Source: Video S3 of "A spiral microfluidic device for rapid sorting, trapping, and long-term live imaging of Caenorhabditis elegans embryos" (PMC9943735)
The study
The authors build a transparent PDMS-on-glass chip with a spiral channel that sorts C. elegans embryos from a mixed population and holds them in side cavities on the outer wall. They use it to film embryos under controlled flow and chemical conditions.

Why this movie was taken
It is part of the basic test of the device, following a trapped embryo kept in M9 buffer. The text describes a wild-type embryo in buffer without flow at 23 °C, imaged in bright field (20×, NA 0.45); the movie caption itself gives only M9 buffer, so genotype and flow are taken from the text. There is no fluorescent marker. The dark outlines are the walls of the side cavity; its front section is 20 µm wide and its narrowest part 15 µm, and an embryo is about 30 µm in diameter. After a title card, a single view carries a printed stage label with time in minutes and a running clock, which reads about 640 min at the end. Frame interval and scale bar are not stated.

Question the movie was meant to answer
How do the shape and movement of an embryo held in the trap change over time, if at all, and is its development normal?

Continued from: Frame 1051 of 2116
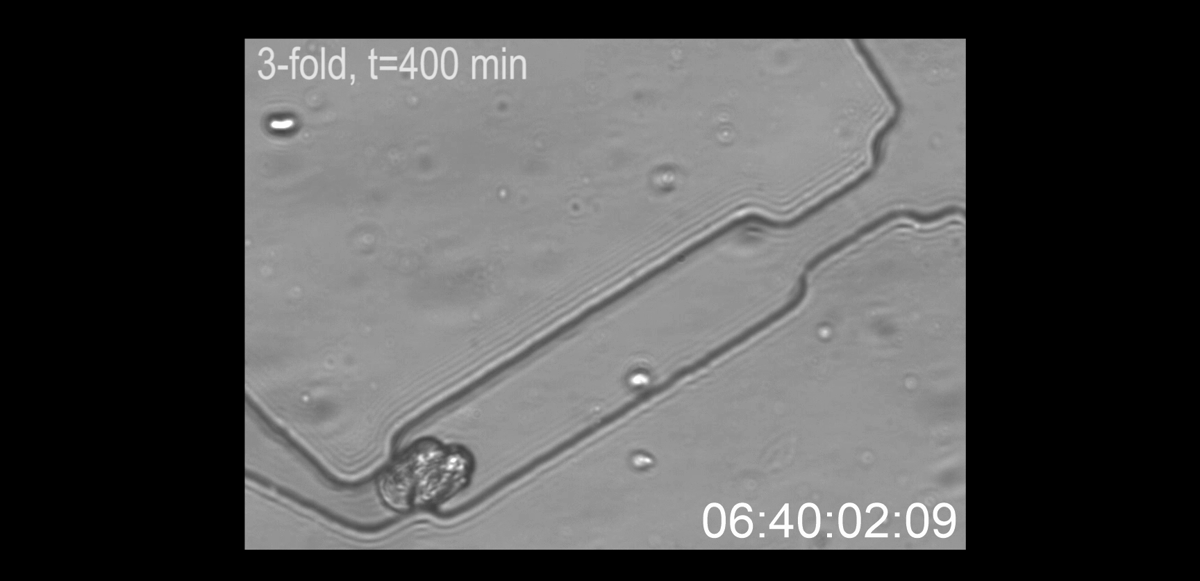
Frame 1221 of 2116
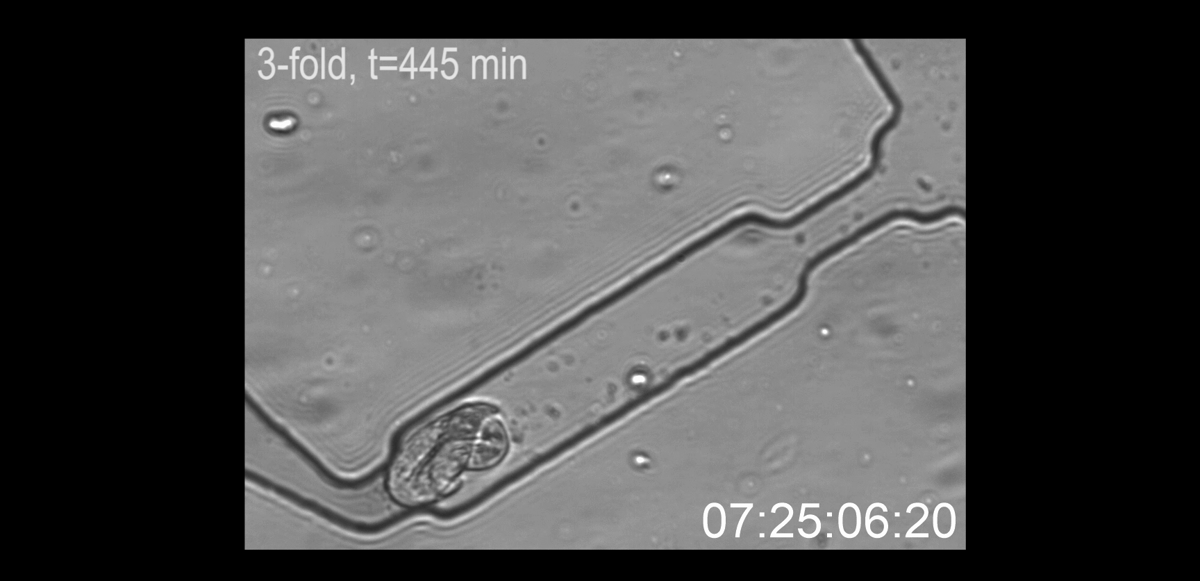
The embryo is a compactly folded, well-formed worm whose muscle makes one brief postural shift and then nearly rests. After a small twitch in the first second of the 445 min clip, the folds slide at about two to three seconds, a notch opens along the flank facing the far cavity wall, and a narrow rounded end or bend appears there. For about the next three seconds that posture barely changes; the clip then ends on a repeated still image that says nothing about movement. Nearby particles stay in place, so muscle rather than flow probably drove the shift. Averaged over the clip, movement is as low as at 345 and 400 min, so the quiet phase probably continues, but the sharp shift argues against paralysis.

The longer outline than at 400 min probably means the embryo has tipped back to lie flat, not that it grew; the earlier compact shape was therefore probably foreshortened. Smooth body borders, helped by refocusing, suggest a mature epidermis with cuticle forming. A bright cross inside the rounded free-end profile could be a pharyngeal lumen seen end-on, or just overlapping folds. The worm remains packed, with no sign of hatching.

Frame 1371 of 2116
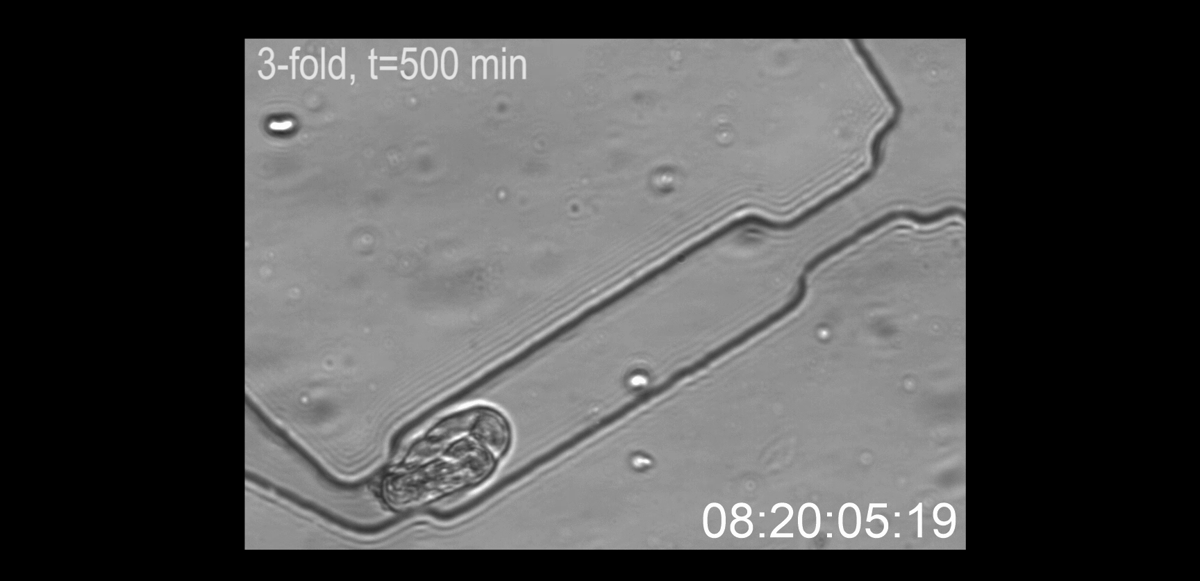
The embryo's muscle is again driving strong, whole-body movement, more than twice as strong as in the quiet clips from 345 to 445 min, so those were a lull rather than weakening. In other embryos, a second active phase follows the inactive one, and this late movement does require synaptic transmission (PMC9448323); neural control is therefore probable here, though not visible. Over about six seconds at 500 min, a blunt, narrow body end or tight bend beside the cavity wall slides back along its neighbour, and the bright gap between folds closes by about four seconds. In the strongest burst, just after, a finger-like profile points toward the narrow end, before the folds repack. The visible border at the free end draws back by a few micrometres and changes shape as loops pass, so it is probably the edge of the body, sliding and rolling within a shell too faint to see.

Between clips, loose particles left the open cavity while debris now sits at the narrow end. Some fluid movement probably occurred, so the embryo's new orientation cannot be credited to muscle alone.

The sharp, smooth folds fit a nearly mature larva. In other embryos, hatching enzymes later weaken the shell; no breach is visible yet, and the continuing 3-fold label does not itself indicate delay.

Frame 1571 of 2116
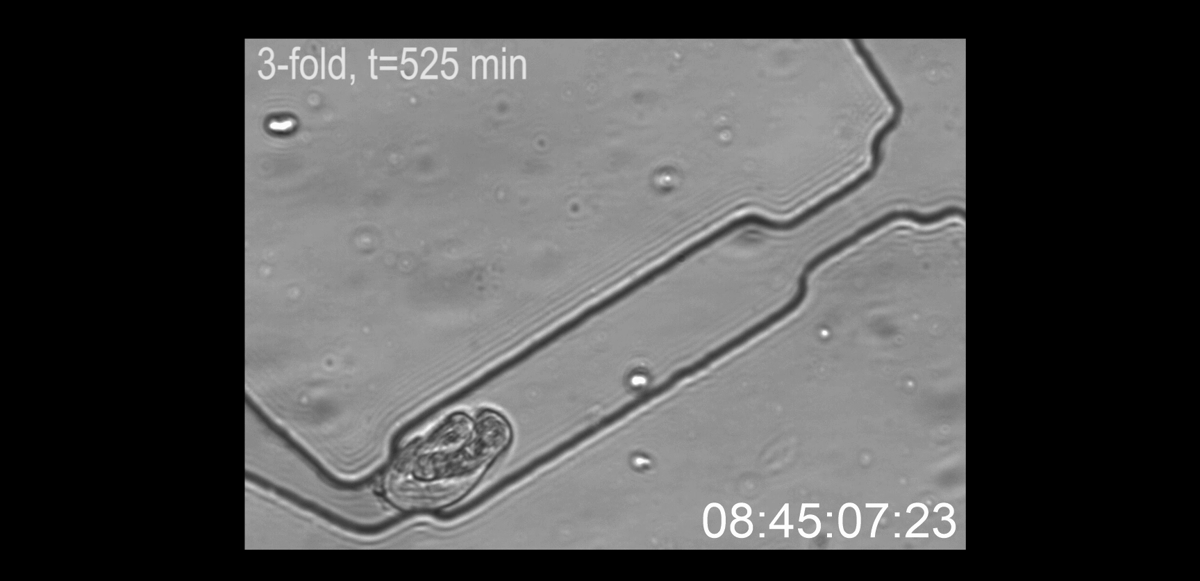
The larva is sliding and rolling inside an intact shell, its muscle still strong 25 minutes after the last bout. Over about eight seconds at 525 min, a blunt, granular body end or tight bend holds its place for some three seconds, extends toward the narrow end of the cavity, then draws back in the last two. As it withdraws, the notch between the loops at the free end reopens and deepens. The outer outline barely moves, so the worm probably pushes against its shell, with dorsal and ventral muscle contracting alternately.

The contents now look regionally different: a coarse-grained fold lies over a pale, smooth zone along the flank and narrow end. The granular part could be intestine, which in other late embryos holds refractile gut granules, and the pale zone a clearer, out-of-focus fold such as the head. Fluid between worm and shell is an alternative, though fine lengthwise streaks there at the end favour tissue. No breach shows, so hatching has not begun visibly.

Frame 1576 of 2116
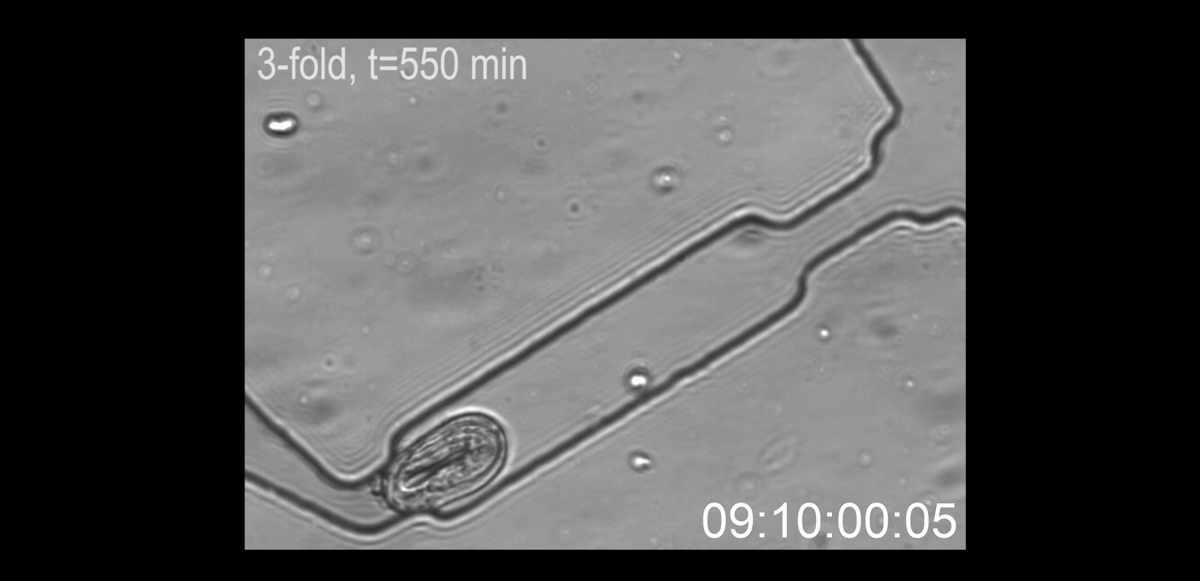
The larva has repacked completely during the unrecorded 25 minutes since the last clip. The loops that bulged at the free end at 525 min, with a notch between them, are now lengthwise folds around a dark central seam, filling a smooth oval. Body-wall muscle probably rolled and slid the worm into this position, but the turn itself was not filmed. The 550 min view covers only a fraction of a second and shows no clear movement, so it cannot reveal whether the worm is active or resting.

The even outline, doubled at the free end, may be the eggshell around the outermost body fold, or just the two edges of that fold. Either way no gap or protruding body shows, so the worm still appears enclosed. In other embryos, hatching followed the first twitch by 4.5 to 6.5 hours on average, depending on the experiment (PMC9448323). Movement here was absent at 155 min and present at 185 min, so hatching is due about now, and remaining folded is not yet evidence of delay.

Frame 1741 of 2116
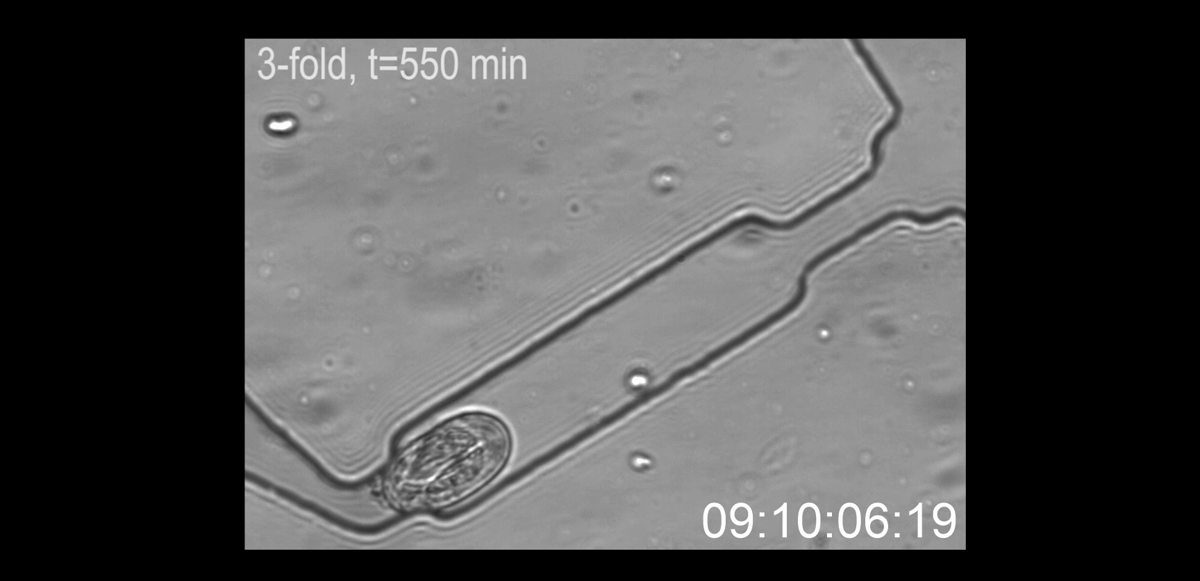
The larva is active at 550 min, answering the question left open by the single view: its body-wall muscle keeps sliding the folds past one another inside the shell. Within about a second, the broad dark seam between lengthwise folds narrows and a small bright point appears at its end near the free pole. The folds shift more modestly until a little over four seconds, then repack again, leaving a bright, slightly bent border between them. Local bending and rolling probably produce this, as strongly as at 500 min.

The outer boundary stays smooth while the inner borders rearrange. From about four seconds, as the folds repack, the free end also creeps outward by about two micrometres while nearby particles stay put. Either the worm's pushing, rather than flow, tilted or nudged the egg, or the visible line is the edge of the outermost fold and moves with it. In other embryos the shell becomes more pliable shortly before hatching, but so small a shift cannot show that here. No breach is visible.

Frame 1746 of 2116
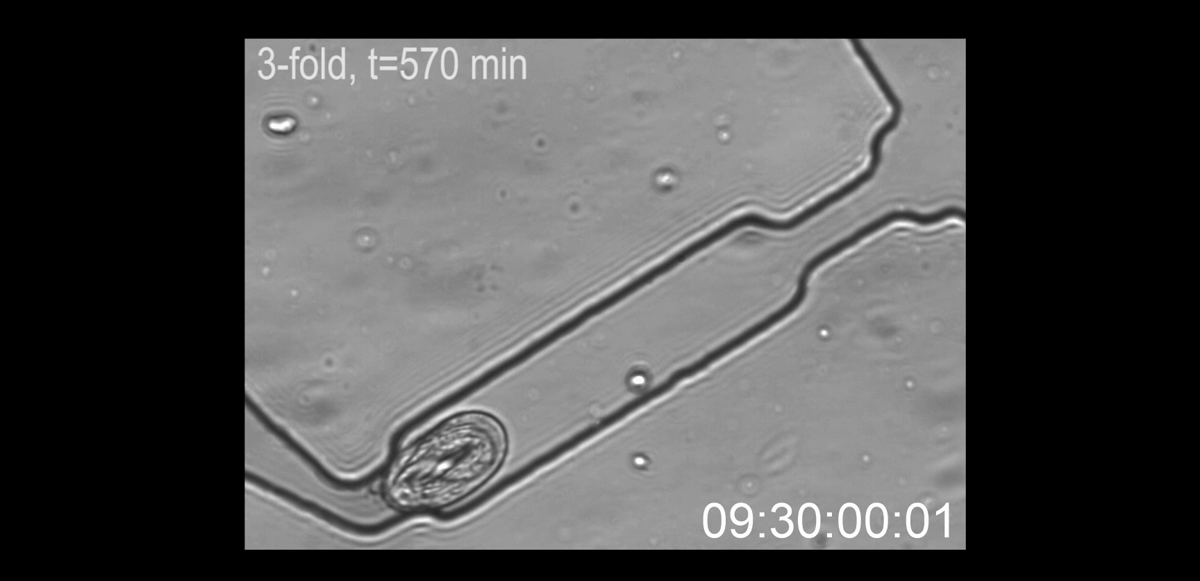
The larva has refolded again in the unrecorded 20 minutes since 550 min, so its body-wall muscle was probably still turning it within the shell. The single bright border between two granular folds is gone. Streaked folds now curve around the free pole, as a hairpin bend would, and enclose a central seam with dark and bright patches that is probably a gap between body loops. The 570 min view lasts only a fraction of a second, so current activity cannot be judged.

A pale crescent separates those folds from the smooth outer line at the free pole. It may be fluid between the worm and its shell, or an out-of-focus body fold. The free end has slipped back slightly toward the narrow end, so its earlier outward creep was not the start of emergence. The shell still looks closed some 6.4 to 6.9 hours after the first twitch, at or slightly past the upper end of the averages reported for other embryos and not clear evidence of delay.

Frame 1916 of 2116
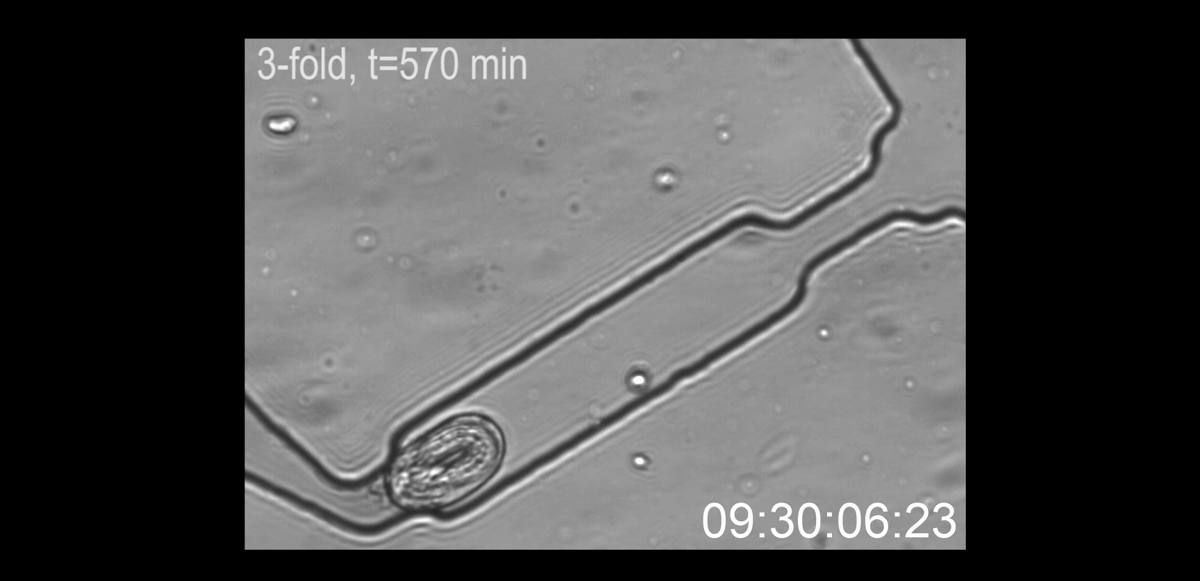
The larva is active at 570 min: its muscle makes one brisk adjustment in the first second, then shifts the body gently within the same posture instead of repacking it. Over the six or so seconds that are recorded, the hairpin around the free pole persists while its streaks and granules slide. The bright patch in the central seam shrinks early, and the dark part of the seam becomes more continuous. Toward the end, rows of bright, bead-like granules become clearer along the curved fold. The worm is probably gliding along its own length or rolling slightly, bringing granule-rich tissue into view. That could be intestine, although bright field cannot identify it.

The pale rim at the free pole remains while the granules move, so it could also be the clearer body wall outside the gut, as well as fluid or another fold. The free end draws back by about a micrometre, and the outer boundary stays smooth and closed. The final second is a repeated still image and cannot be read as rest. Movement about half as strong as at 550 min fits the punctuated bouts of other late embryos (PMC9448323) and does not show weakening; no breach or emergence is visible.

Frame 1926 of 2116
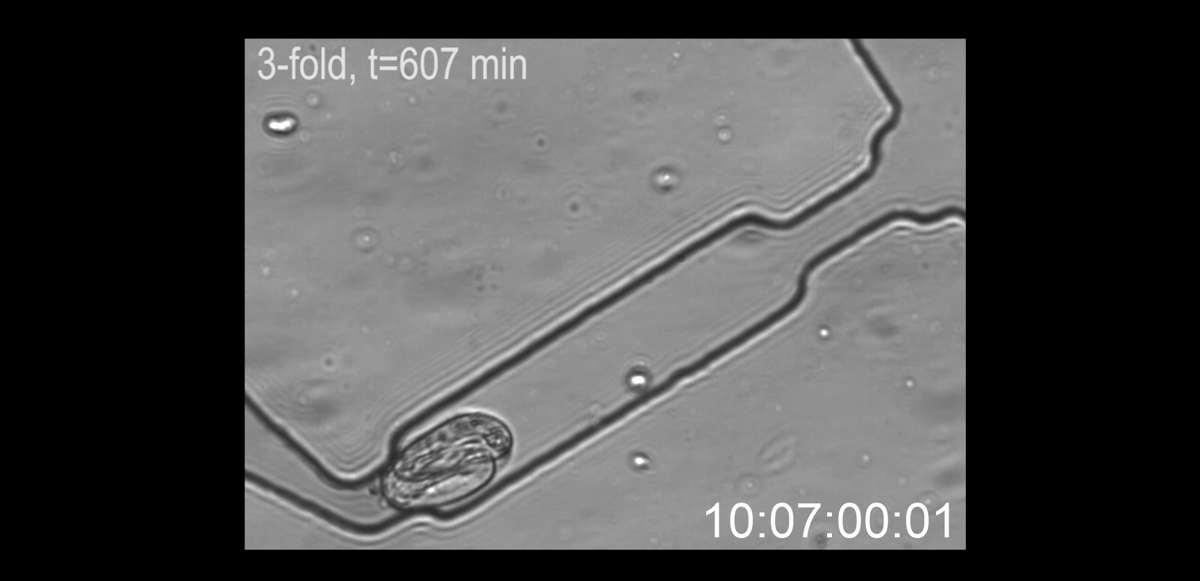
The larva has refolded during the unrecorded 37 minutes since 570 min, so its body-wall muscle probably kept working. The even hairpin has given way to two unequal parts: a granular fold along one cavity wall that bends around at the free pole, and a paler, smooth-edged part on the opposite flank that ends short of it. The step between them breaks the former oval.

In other embryos, the shell becomes more flexible just before hatching, and a worm pushing against it can distort the outline. That may be happening here, but the outline was also notched at 212, 400, 445 and 525 min without emergence, so a body edge inside a shell too faint to see is at least as likely. No continuous outer line bridges the step, so the smooth line I favoured as shell at 550 min may have been the edge of a body fold. The pale part could equally be clear body or fluid-filled shell.

Neither a tear nor a freed head is evident, so a breach remains unproven. At 7.0 to 7.5 hours after the first twitch, hatching is later than the 4.5 to 6.5 hour averages reported for other embryos (PMC9448323), though arrest seems unlikely.

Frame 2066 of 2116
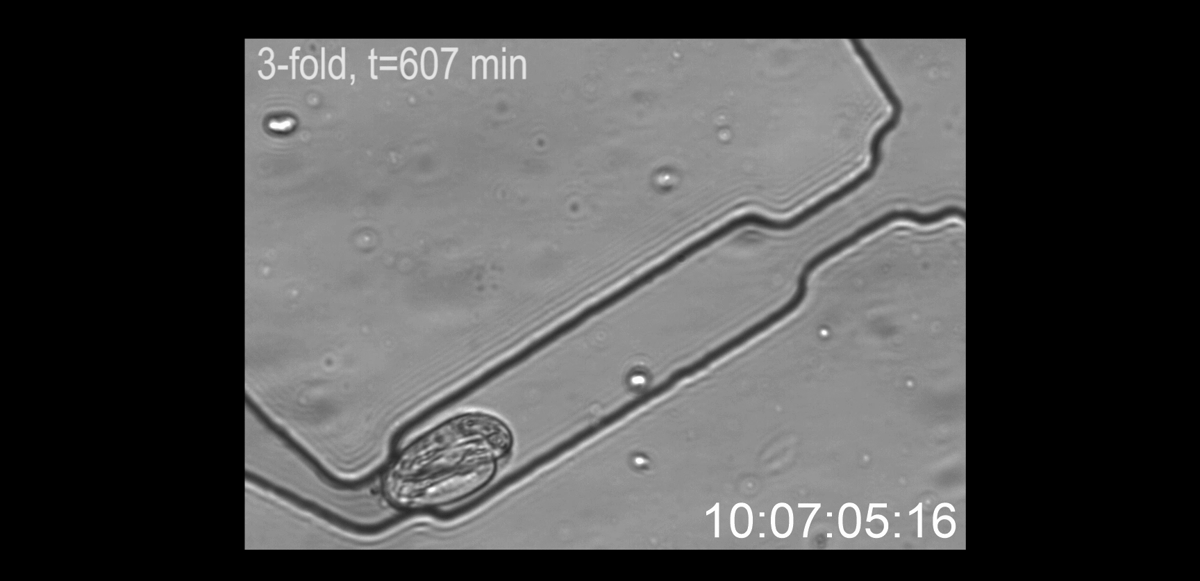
The larva is still alive and active at 607 min, its muscle sliding tissue gently within one posture, as at 570 min. Over about five and a half seconds the two unequal parts and the step between them hold their places. Meanwhile the streaks between the folds shift, and a dark lengthwise seam becomes more continuous toward the end. The small ring-like detail near the tip of the granular fold also changes shape and fades, probably because the body glides or rolls slightly.

The steady step means that the altered outline is not being actively pushed outward during this clip. A softened shell holding a bulge could look like this, but so could a resting body fold inside a shell too faint to see, so the outline does not show whether the shell has weakened. The worm does not lengthen into the cavity and no head or tail comes free. Continued movement argues against late death or paralysis in the trap, leaving hatching still to come and somewhat late.

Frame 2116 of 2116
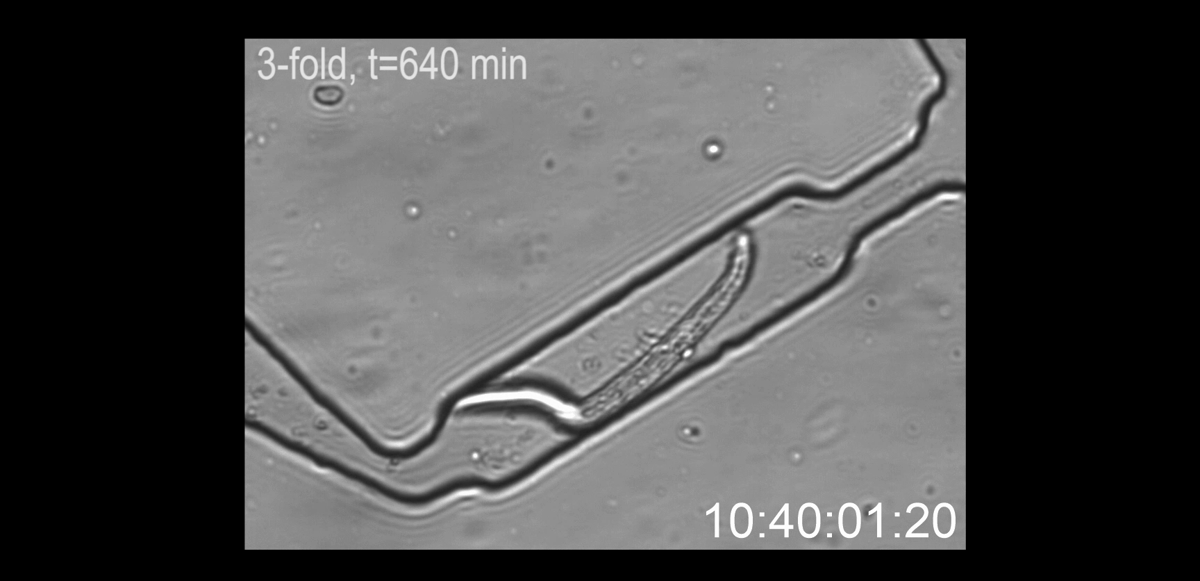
The embryo has hatched: a slender first-stage larva now swims free in the cavity, so the printed 3-fold label no longer describes its state. Hatching fell in the unrecorded gap between 607 and 640 min, 7.0 to 8.1 hours after the first twitch, against averages of 4.5 to 6.5 hours in other recordings (PMC9448323). Enzymes probably weakened the shell before muscle pushed through, but neither the breach nor a clear empty shell is visible.

The larva spans about 2.2 to 2.5 egg lengths as seen, direct evidence that elongation passed twofold. This is a minimum, because the bright half probably lies out of focus and tilted; in other embryos the final length is about fourfold (PMC11189629). Within about 1.5 seconds, the half nearest the narrow end reverses its bend three times, sagging and arching in turn, while the other half flexes and its tip advances toward the cavity mouth. This fits alternating dorsal and ventral muscle contraction, probably coordinated by motor neurons, with the new cuticle and internal pressure resisting collapse. Head and tail cannot be assigned.

The trap therefore permitted ordered morphogenesis, hatching and active movement in this embryo. Subtle cellular defects remain untested.

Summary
The embryo built a worm inside a fixed-size eggshell, probably by epidermal actomyosin squeezing first and then with muscle helping. It was labelled gastrula at 0 min and bean at 35, 65 and 95 min, with a flank dent already present at 35 min. That dent deepened into a cleft by comma (125 min), and the body folded as it lengthened through 1.5-fold (155 min) and 2-fold (185 min). The first movement within the shell appeared in the 185 min clip, fitting the onset of body-wall muscle twitching, and 3-fold was reached by 212 min. Muscle is known to be needed to pass twofold, so that coupling probably worked here.

From 212 to 607 min the folded worm kept sliding and refolding while epidermis and cuticle probably matured. Movement was active from 185 to 313 min, about half as strong from 345 to 445, strongest at 500 to 550, and intermediate at 570 and 607. Between 607 and 640 min it hatched. At 640 min a slender larva, at least 2.2 to 2.5 egg lengths long, flexed in the cavity, so the printed 3-fold label was out of date.

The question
The movie answers this partly. Shape clearly changed in the normal order, from cleft (frame 356) to folded 2-fold embryo (531), packed 3-fold worm (1051, 1741) and free larva (2116). Movement was absent from the clips up to 155 min, appeared during the 185 min clip (by frame 631), persisted in varying strength, and became free body bending after hatching. Hatching with active movement is the best evidence that development was broadly normal and that the trap did not arrest it.

Whether it was entirely normal is not shown: this is one embryo without an untrapped control, filmed in seconds-long clips separated by long gaps, some ending on repeated still images, without cell-level detail. Hatching itself was missed.

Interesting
Movement fell and rose in the order known from other embryos: early flipping, a relatively inactive phase, then a second active phase that needs synaptic transmission (PMC9448323). The low clips at 345, 400 and 445 min could be that middle phase, and the return by 500 min the start of nerve-driven movement. Confidence is moderate to low, because clips are short and focus changed. Continuous filming with calcium reporters in muscle and neurons, compared with synaptic mutants, would test it.

Hatching came 7.0 to 8.1 hours after the first twitch, against averages of 4.5 to 6.5 hours in other recordings (PMC9448323), and the quiet phase also came late. Comma to 3-fold took only 87 minutes and showed no obvious slowing, so the later programme may have run slow, whether from trapping, temperature or buffer. In that study the phases scaled with hatching time, so this is plausible but rests on one embryo. Untrapped siblings at the same temperature would test it.

The whole egg reoriented between clips. It probably rolled between 125 and 155 min, before visible twitching, and tipped up around 313 to 400 min before lying flat by 445. Slight flow may explain the early turn, with worm pushing contributing later. I am fairly sure it reoriented, but unsure why. Beads beside wild-type and paralysed embryos, imaged in depth, would separate the causes.

The stepped outline at 607 min could mean a softening shell, but similar notches at 212, 400, 445 and 525 min suggest the visible line is often just the edge of the body. A labelled shell would settle it.

